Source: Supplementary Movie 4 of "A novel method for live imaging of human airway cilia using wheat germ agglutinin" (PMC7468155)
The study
The authors label the inner surface of freshly removed, unfixed mouse and human tracheae with a fluorescent lectin, and film it with a high-speed camera to study ciliary movement without detaching the cells.

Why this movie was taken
The trachea came from a patient who had a tracheotomy about 1 month before sampling; other movies show undamaged and irradiated human tracheae. The strip was incubated for 1 h in FITC-wheat germ agglutinin, which binds sialic acid and N-acetylglucosamine and is used here to label cilia, then rinsed. The luminal surface is viewed from above with a x60 water-immersion lens. There is one greyscale panel; the legend mentions both transmitted and epi-fluorescent light, but no label says which is shown (it looks like fluorescence). Double-headed arrows seen in the last frame are drawn on by the authors and not explained in the legend. Playback is 0.3x real speed; capture was at 50 or 125 frames per second, and which was used here is not stated. Scale bar 20 µm.

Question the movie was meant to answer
What do the cilia look like on this epithelium, and how, if at all, do they move, including the direction or axis of any beating?

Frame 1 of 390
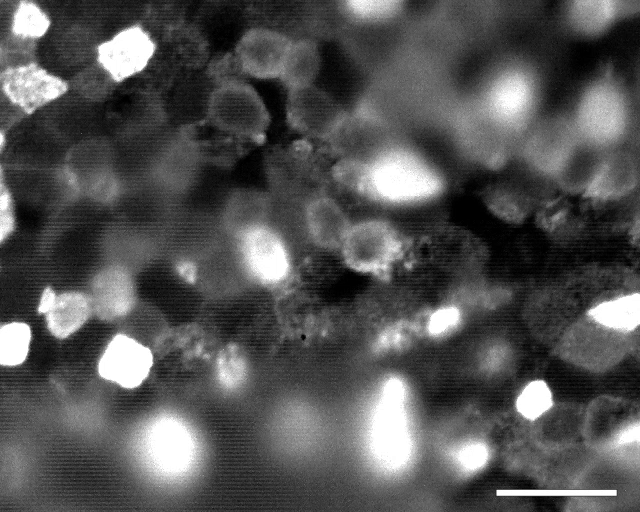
This is the luminal face of a human trachea, a pseudostratified epithelium in which multiciliated cells share the surface with mucus-secreting goblet cells. In healthy airway, each ciliated cell carries a few hundred cilia driven by axonemal dynein. They beat several to over ten times a second, aligned by planar polarity so that mucus moves toward the larynx. FITC-WGA binds sialic acid and N-acetylglucosamine on ciliary membranes, but also on other apical glycocalyx and on mucins, so label alone does not identify a cilium. The movie tests whether cilia persist about a month after tracheotomy, and whether they still beat along a shared axis.

The epithelium does not present a continuous ciliary carpet here. Compact, intensely labelled cells about 8–10 µm across are scattered among weakly labelled polygonal cells. The bright ones are probably mucin-filled goblet cells, though damaged cells that let lectin inside would look similar. Several rounded cells bind WGA mainly at their rims, and granular patches between cells could be cilia seen end-on, microvilli or adherent mucus. Cells lie at different focal depths, so the surface is uneven. Patchy ciliation would fit injury from dry air or the tube, but one frame cannot show beating.

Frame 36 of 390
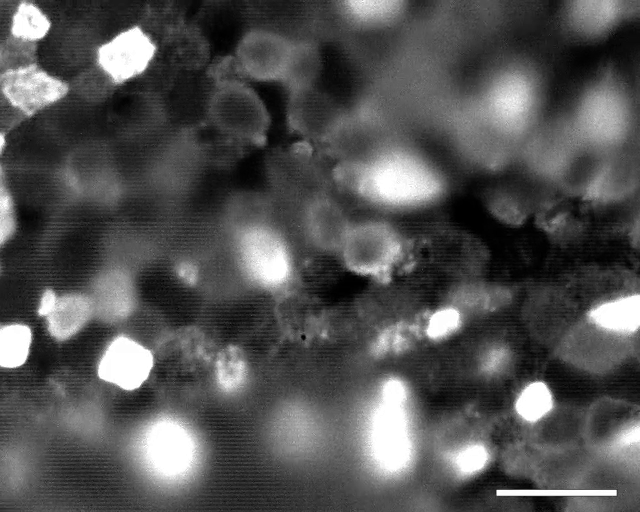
A small group of cilia is beating on this surface, while nearly all other cells stay still. In the fuzzy WGA-positive patch between the oval bright cell and the central rounded cell, fine strands swing back and forth about every 14 frames relative to the cells around them. That is roughly 4 beats per second if capture was 50 frames per second, or 9 if it was 125. About two cycles fit into this interval, clearest before focus changes near its end. A fainter spot next to the small bright cell swings at a slightly slower rate. Repeated motion of one patch against still neighbours fits dynein-driven cilia, not passive mucus. It is slight and easily missed, and it is sparse compared with the authors' undamaged human trachea, where cilia sweep several micrometres over about half the field.

The granular patches elsewhere and the knobbly rim of the central rounded cell show no such rhythm, so they are probably microvilli, adherent mucus or immotile cilia. The strongly labelled cells hold their outlines, with no visible mucin release. One speckled cell lower down resolves into separate bright clumps, and the sheet shifts by under half a micrometre at the end, which fits a slight change in focal depth rather than a cellular response.

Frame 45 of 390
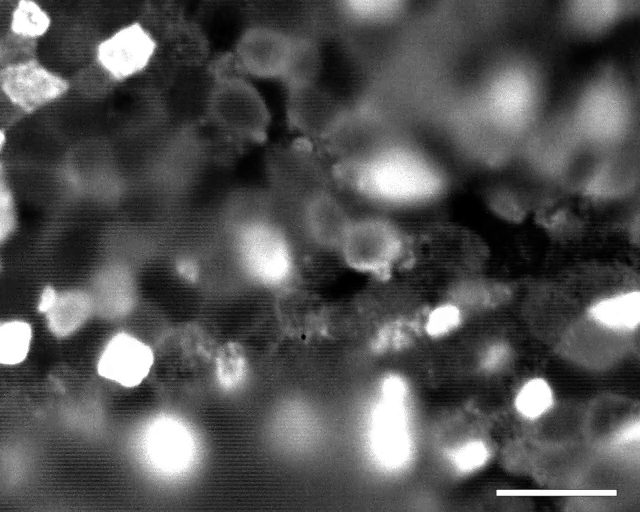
The epithelium sways as one sheet over this interval, and the sway is larger than any ciliary movement now visible. Brightly labelled cells, rounded cells and granular WGA-positive patches drift on in one direction for a few frames, then swing back together by about 0.6 µm. Cells without visible cilia move just as far, so the force is probably vibration or handling of the strip or stage. The slight loss of detail around the central rounded cell fits an accompanying small focus change.

The fuzzy patch that beat earlier, between the oval bright cell and the central rounded cell, lies at another depth now and its strands are hard to follow. Only about 0.07–0.18 s passes if all captured frames are shown, less than one of its 14-frame cycles. This stretch therefore neither confirms nor weakens its beating. The probable goblet cells keep their outlines, with no visible mucin release.

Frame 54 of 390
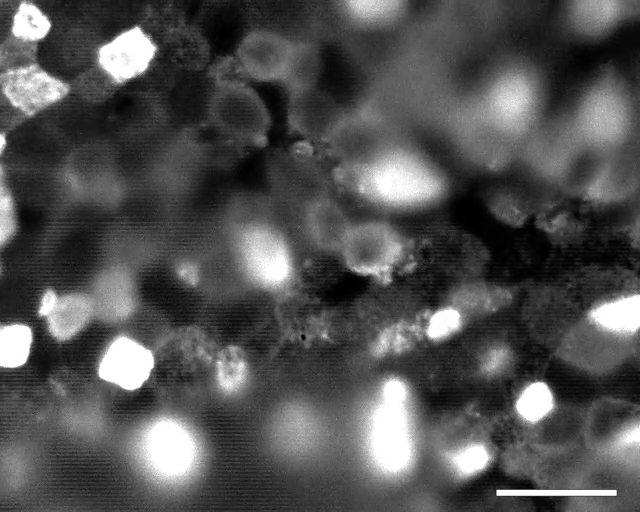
The epithelium finishes one swing and then sways back as a whole, by about 0.6 µm in the second half of the interval, while a dark speck in the optics stays fixed. Bright, probably mucin-filled cells, rounded cells and granular patches travel equally far. As the sheet moves, WGA-positive granules sharpen on the rim of the central rounded cell and on patches between cells, recovering detail lost just before. Reversal of both position and focus fits vibration of the strip better than glycocalyx change or secretion.

With the surface better focused, the granular texture looks like short, stubby projections or clinging mucus. Cilia from healthy human airway average about 7 µm (PMC2790614), although cilia seen end-on would look shorter. The fuzzy patch that beat earlier shows short spiky strands at its edge, which supports cilia as the source of its motion, but about 0.07–0.18 s is too short to show a full cycle there. The granules on the rounded cells keep their arrangement.

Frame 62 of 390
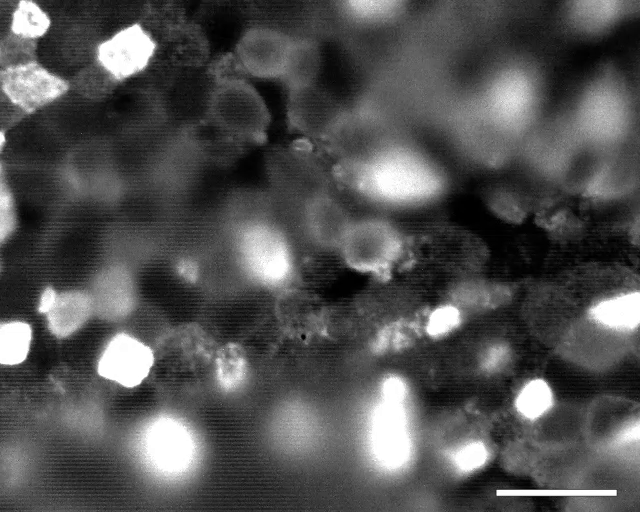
The epithelium keeps swaying passively, and the beating patch cannot be followed through a full cycle in this short stretch. Bright cells, rounded cells and granular patches hold near one end of the sway, then swing back together by about 0.4 µm in the second half. With the two preceding swings, this makes a back-and-forth rocking of the whole strip. Cells without cilia take part equally, so vibration or handling explains it better than ciliary force, which would move tips relative to their own cell.

The slight focus change that comes with the swing makes the thin WGA-positive borders of several rounded and weakly labelled cells clearer, while the granules on the central rounded cell soften. Some weakly labelled cells, well over 10 µm across, carry only a fine stipple, probably microvilli or glycocalyx. Broad, unciliated surfaces could reflect repair, since surviving airway cells are known to flatten and spread over injured areas before cilia regrow, but this movie does not show cell identity. Only about 0.06–0.16 s passes, about half a beat of the motile patch.

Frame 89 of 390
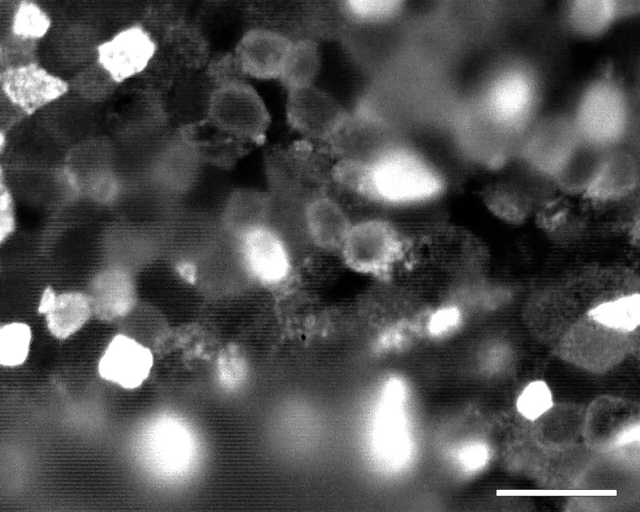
The fuzzy patch between the oval bright cell and the central rounded cell beats again as focus brings it back, with strands and a compact clump changing position about every 14 frames, nearly two cycles here. A spot next to the small bright cell and another just below that cell also swing relative to their neighbours, at somewhat slower rates. If all captured frames are shown, the interval lasts about 0.2–0.5 s. Different rhythms in separate patches fit independently beating cilia, not the whole-sheet sway, which continues with a range of about 0.4 µm.

The focal plane also moves through the uneven epithelium. The blurred area above and left of centre resolves into closely packed rounded cells about 7–10 µm across, with WGA-positive rims, and the central rounded cell is beaded around most of its edge. The speckled cell and the clumps beside a bright cell blur, so they lie at another depth. The large, weakly labelled cells near the right edge show fine, even stippling, which suggests microvilli or glycocalyx rather than long cilia. Most newly focused surfaces show no motile tuft, so ciliation is sparse. The rounding could reflect injured, loosening or regenerating cells. The probable goblet cells show no mucin release.

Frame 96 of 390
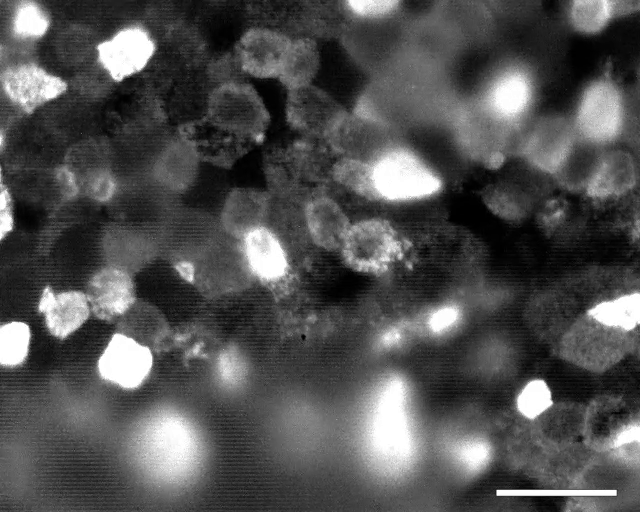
The motile patch between the oval bright cell and the central rounded cell changes shape over this short interval, its compact clump shifting and its strands rearranging. Focus steps at the same time, and 0.06–0.14 s is only about half of its 14-frame cycle, so stroke and refocusing cannot be separated here.

A second small WGA-positive patch right of centre, between rounded cells, also changes: its slanted streaks draw into a compact, ring-like cluster about midway through and stay that way. Bending cilia could do this, but the patch does not swing back, so refocusing is the likelier cause.

Elsewhere the same step brings granules into view over the central rounded cell and on the pair of rounded cells above it, where mainly rims were visible before. These cells probably carry short projections or clinging glycoprotein across their apical faces. A speckled cell lower down blurs further, as expected on an uneven surface. The probable goblet cells show no mucin release.

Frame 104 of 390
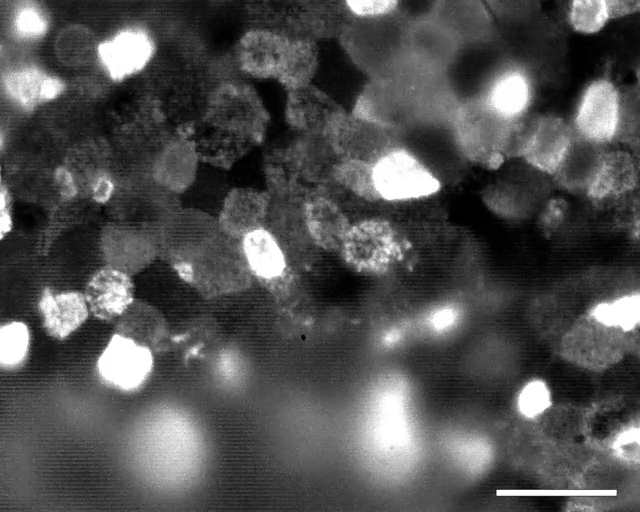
The epithelium is optically re-sectioned in one step midway through, and thin bright strands come into focus in the motile patch between the oval bright cell and the central rounded cell. They lie above the spiky layer seen there before, as cilia would above their cell. One bright strand moves by about a micrometre relative to its surroundings, but focus changes too and only about half a beat fits into 0.06–0.16 s.

The rounded cell above and left of the central one, and the central rounded cell, change from WGA-positive rims to granules across most of their faces. The speckled cell lower down blurs further, while another rounded cell above the bright polygonal cell resolves into separate clumps. This fits a plane passing toward the apical caps of domed cells, which probably carry short, stubby projections, clumped ciliary remnants or adherent glycoprotein.

Beside the bright polygonal cell, granular material sharpens into a few streaks roughly 2–4 µm long. These could be matted cilia or mucus strands, but they keep their angles after the step. The tuft right of centre blurs without swinging back, further favouring refocusing over bending.

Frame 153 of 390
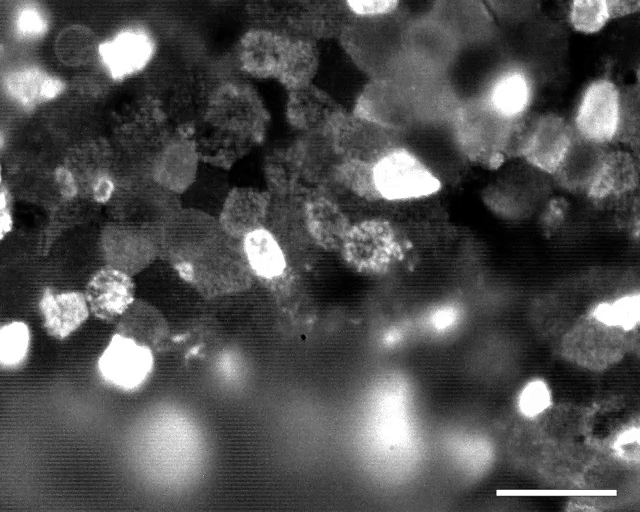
Cilia beat clearly in a few small patches, now that the focal plane holds nearly steady for about 0.4–1 s if all captured frames are shown. In the patch between the oval bright cell and the central rounded cell, bright strands swing about 1 µm and return, about every 14 frames, for more than three cycles. That is near 4 or 9 beats per second at 50 or 125 frames per second. The strands swing along a shared slanted axis while cells around them stay within about 0.1 µm, so the motion is active rather than strip movement.

Fainter material just above the streaks beside the bright polygonal cell, a spot next to the small bright cell, a small patch above the central rounded cell and material at the border of a bright cell near the right edge also oscillate. Their periods differ, about 11–15 frames, and the axis beside the polygonal cell leans opposite to the first. The patches are therefore not driven together and probably do not share a beat axis.

The streaks themselves keep their angles and branching, and the granules on the rounded cells keep their arrangement, so these are probably mucus, glycocalyx or immotile cilia. The clumps on the cell above the polygonal cell persist once focus is stable, which fits refocusing rather than secretion. The probable goblet cells show no mucin release.

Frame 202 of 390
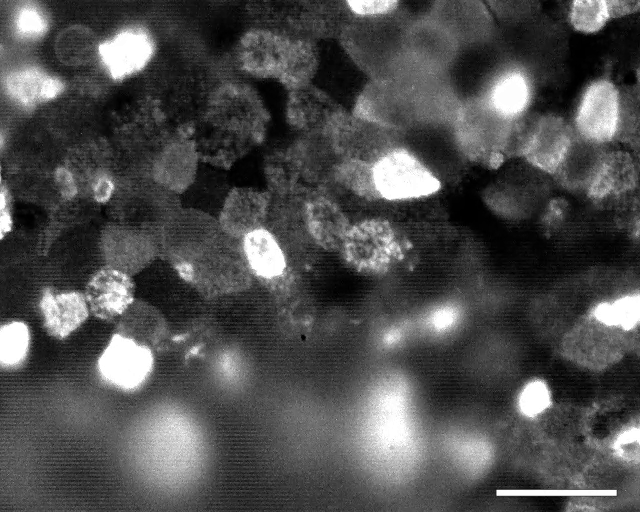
The same few patches keep beating through this second stretch of steady focus, with no sign of slowing or stopping. The strands between the oval bright cell and the central rounded cell complete about three more cycles at the same 14-frame period and about 1 µm range. The patch near the right edge repeats about every 11–12 frames and the spot next to the small bright cell about every 15. Because each keeps its own rhythm, the cilia are probably driven within separate cells, without the coupling that carries metachronal waves across healthy airway.

Most of the surface remains still. The WGA-positive streaks beside the bright polygonal cell keep their angles and fork, and the clumps on the rounded cell above it and the beading of the central rounded cells neither sweep nor shimmer. Focus has now stayed nearly constant for about 0.8–2 s in total if all captured frames are shown, so even slow beating should have shown on these structures. They are probably not motile cilia, or are cilia that are arrested or bound in mucus. The probable goblet cells keep their outlines, with no visible mucin release.

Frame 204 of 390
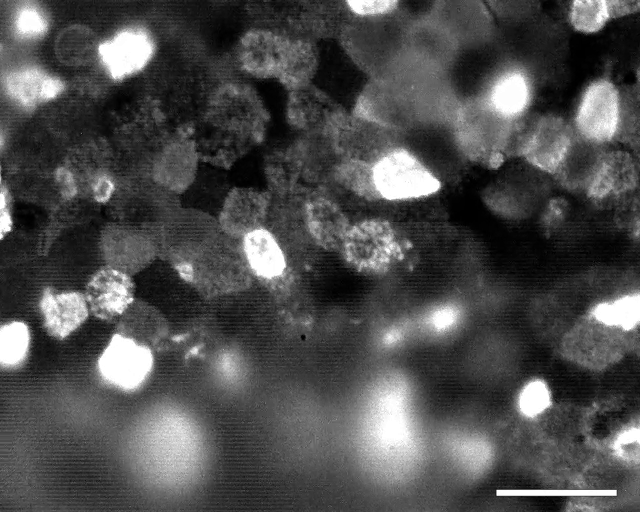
The epithelium does not visibly change over this very short interval, about 0.02–0.04 s if all captured frames are shown. The WGA-positive streaks beside the bright polygonal cell keep their angles and fork, and the clumps on the rounded cell above it and the beading on the central rounded cells stay in place. The fine stipple on weakly labelled cells looks slightly crisper, but without displacement, so it is not evidence of movement.

Two frames are about a seventh of the 14-frame cycle of the motile patch between the oval bright cell and the central rounded cell. Its strands move only about 1 µm over half a cycle, so little displacement is expected here. This stillness says nothing against the beating seen over longer stretches.

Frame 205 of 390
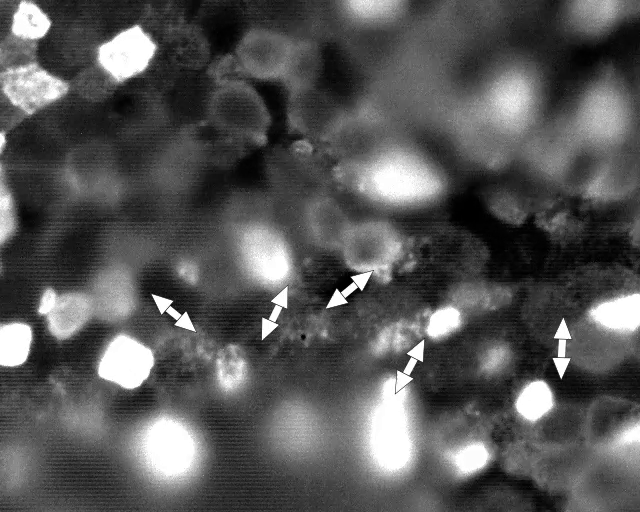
The recording jumps back to a depth like that of its opening, and the authors now mark five axes on the epithelium. Bright, probably mucin-filled cells keep their positions while focus changes abruptly almost everywhere, too much for a cellular response in one frame. The central rounded cells change from granular faces to WGA-positive rims, so the plane probably lies below their caps, while cells lower in the field sharpen.

Loose, fuzzy WGA-positive patches appear beside the arrows. The second and third arrows flank the patch between the oval bright cell and the central rounded cell, where strands were already beating, and their slants are close to its measured beat axis. The leftmost arrow leans the opposite way, as did the fainter beating above the streaks near the bright polygonal cell. The arrows therefore probably mark back-and-forth beat axes. They differ by tens of degrees, which would suggest poorly shared planar polarity. A single frame shows no stroke itself.

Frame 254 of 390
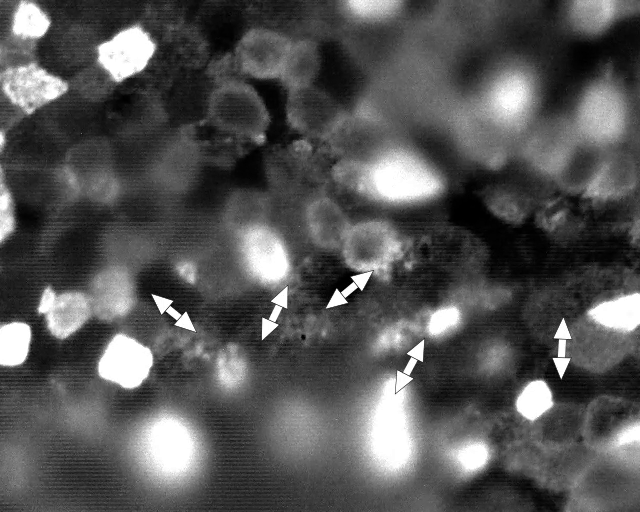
Cilia beat beside some of the authors' arrows. The fuzzy patch between the second and third arrows shifts back and forth for more than three cycles, about every 14 frames, within about 0.4–1 s if all captured frames are shown. Strands next to the small bright cell swing about every 15 frames, and a spot beside the fourth arrow also changes position repeatedly. The motion is only about a micrometre, while cells nearby stay within about 0.1 µm. The patch beside the leftmost arrow shows no clear rhythm at this depth.

The sequence begins slightly earlier in the same recording than the opening frame, then repeats the opening from frame 241. Those first 36 frames are therefore a new stretch, and they show the same rhythm in the patch between the arrows.

Focus drifts modestly. Several rounded cells above and left of the central one gain crisp rims, while the speckled cell's clumps blur, as expected for domed cells at different depths. The small tuft to the right of centre resolves into slanted streaks again and then holds them. It could be a stationary ciliary tuft or mucus strands. The probable goblet cells show no mucin release.

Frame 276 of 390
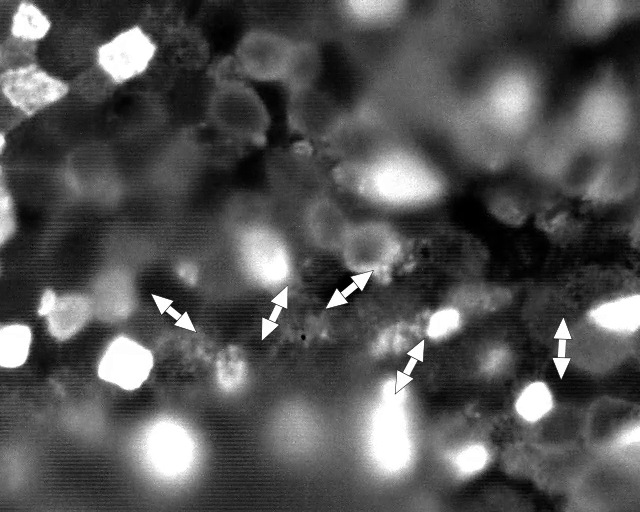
The patch between the second and third arrows beats on through the first part of this interval, one more cycle at its 14-frame period, then becomes hard to follow as focus moves to another level. Strands next to the small bright cell also swing. These frames repeat an early part of the recording, so they confirm the same beats rather than adding new ones. The epithelium shifts together by a few tenths of a micrometre near the end.

The speckled cell regains its separate clumps, the rounded cells above and left of the central one lose their crisp rims, and the tuft to the right of centre blurs. The patch beside the small bright cell resolves into granules, probably mucus, ciliary remnants or cilia seen end-on. Because these cells gain and lose detail together with depth, their apparent changes need not involve dynein activity, unlike the rhythmic patch. The patch beside the leftmost arrow shows no clear rhythm at this depth. The probable goblet cells show no mucin release.

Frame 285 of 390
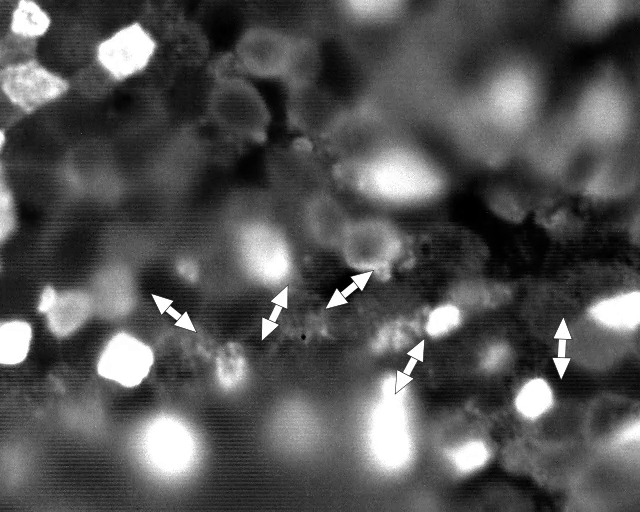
The epithelium sways passively, and too little time passes to follow a full ciliary cycle. Bright, probably mucin-filled cells, rounded cells and the patches beside the arrows drift one way, then swing back together by about 0.6 µm, while the dark speck in the optics stays fixed. The sway runs roughly along the rightmost arrow but across others, and it moves unciliated cells just as far, so it is strip or stage movement rather than beating along the marked axes. It is the same swing seen early in the movie, replayed.

A small focus change comes with it. The rounded cells above and left of the central one regain thinner rims, the tuft to the right of centre sharpens slightly, and a large thin-rimmed cell at the lower right blurs. The granules beside the small bright cell keep their arrangement. Only about 0.07–0.18 s passes if all captured frames are shown, less than one 14-frame cycle of the patch between the second and third arrows, so this adds little about its beating.

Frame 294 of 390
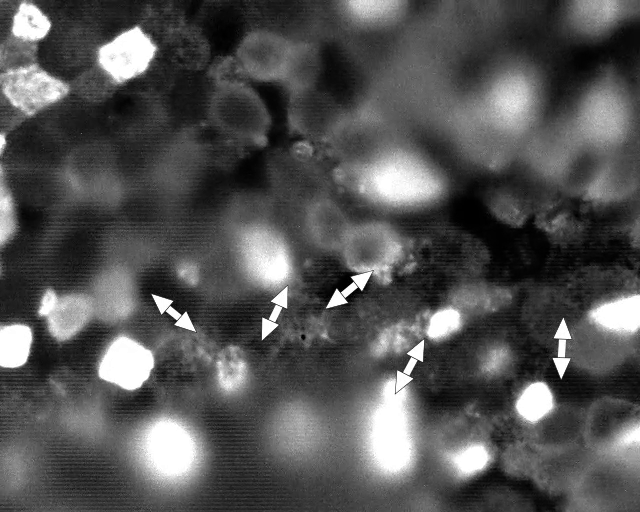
The epithelium sways back, and this external movement is again larger than any ciliary motion. Bright, probably mucin-filled cells, rounded cells and arrow-marked patches reach the end of the swing and then move together by about 0.6 µm in the second half. Unciliated cells travel as far as the patches, so the force is probably external to the cilia.

Focus improves across several cells. The thin-rimmed cell at the lower right regains the edge it had just lost, supporting refocusing rather than membrane change. A WGA-rimmed body about 3 µm across also sharpens beside the dark gap above the central rounded cell, perhaps a shed bleb or mucus globule. The fuzzy patch between the second and third arrows resolves into short, spiky strands at its edge. Since this patch beats over longer stretches, these are probably cilia or strands carried by them. Only about 0.07–0.18 s passes, too short for a complete cycle.

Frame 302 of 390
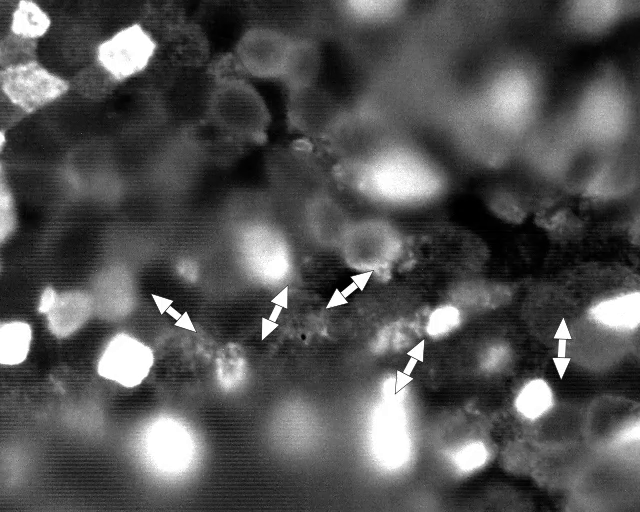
The epithelium rocks back once more as a whole. Bright, probably mucin-filled cells, rounded cells and arrow-marked patches hold near one end of the sway, then swing together by about 0.4 µm. The direction is roughly parallel to the rightmost arrow, but cells without visible cilia travel just as far, so it again points to movement of the strip or stage.

The spiky strands between the second and third arrows soften, and the granules beside the small bright cell keep their arrangement. The WGA-rimmed body above the central rounded cell now looks flattened instead of round. It may have tilted or deformed, as a loosely attached bleb or mucus globule could, but a small focus change would also clip its outline. With only about 0.06–0.16 s covered, about half a cycle of the beating patch, its stroke cannot be followed here.

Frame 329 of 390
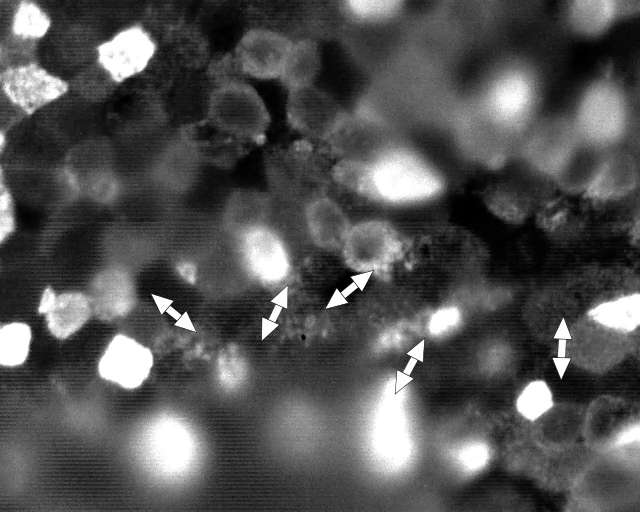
The patch between the second and third arrows beats again as focus returns to it, nearly two cycles at a 14-frame period over roughly 0.2–0.5 s if every captured frame is shown. A spot beside the fourth arrow and strands next to the small bright cell also swing relative to their neighbours, at somewhat slower rates. This repeats the earlier pass through the same frames and supports the arrows as marks of ciliary beating at these places.

Focus steps through the epithelium meanwhile. Closely packed rounded cells, 7–10 µm across, regain rims and beading above and left of the central one and beside it, whereas the speckled cell and the patch beside the small bright cell blur. These opposite changes fit domed cells at different heights. The tuft right of centre again resolves into slanted streaks, so its position is stable and its shape follows depth. The small body above the central rounded cell looks rounder and granular again, which favours focal clipping over the deformation suggested earlier. The probable goblet cells show no mucin release.

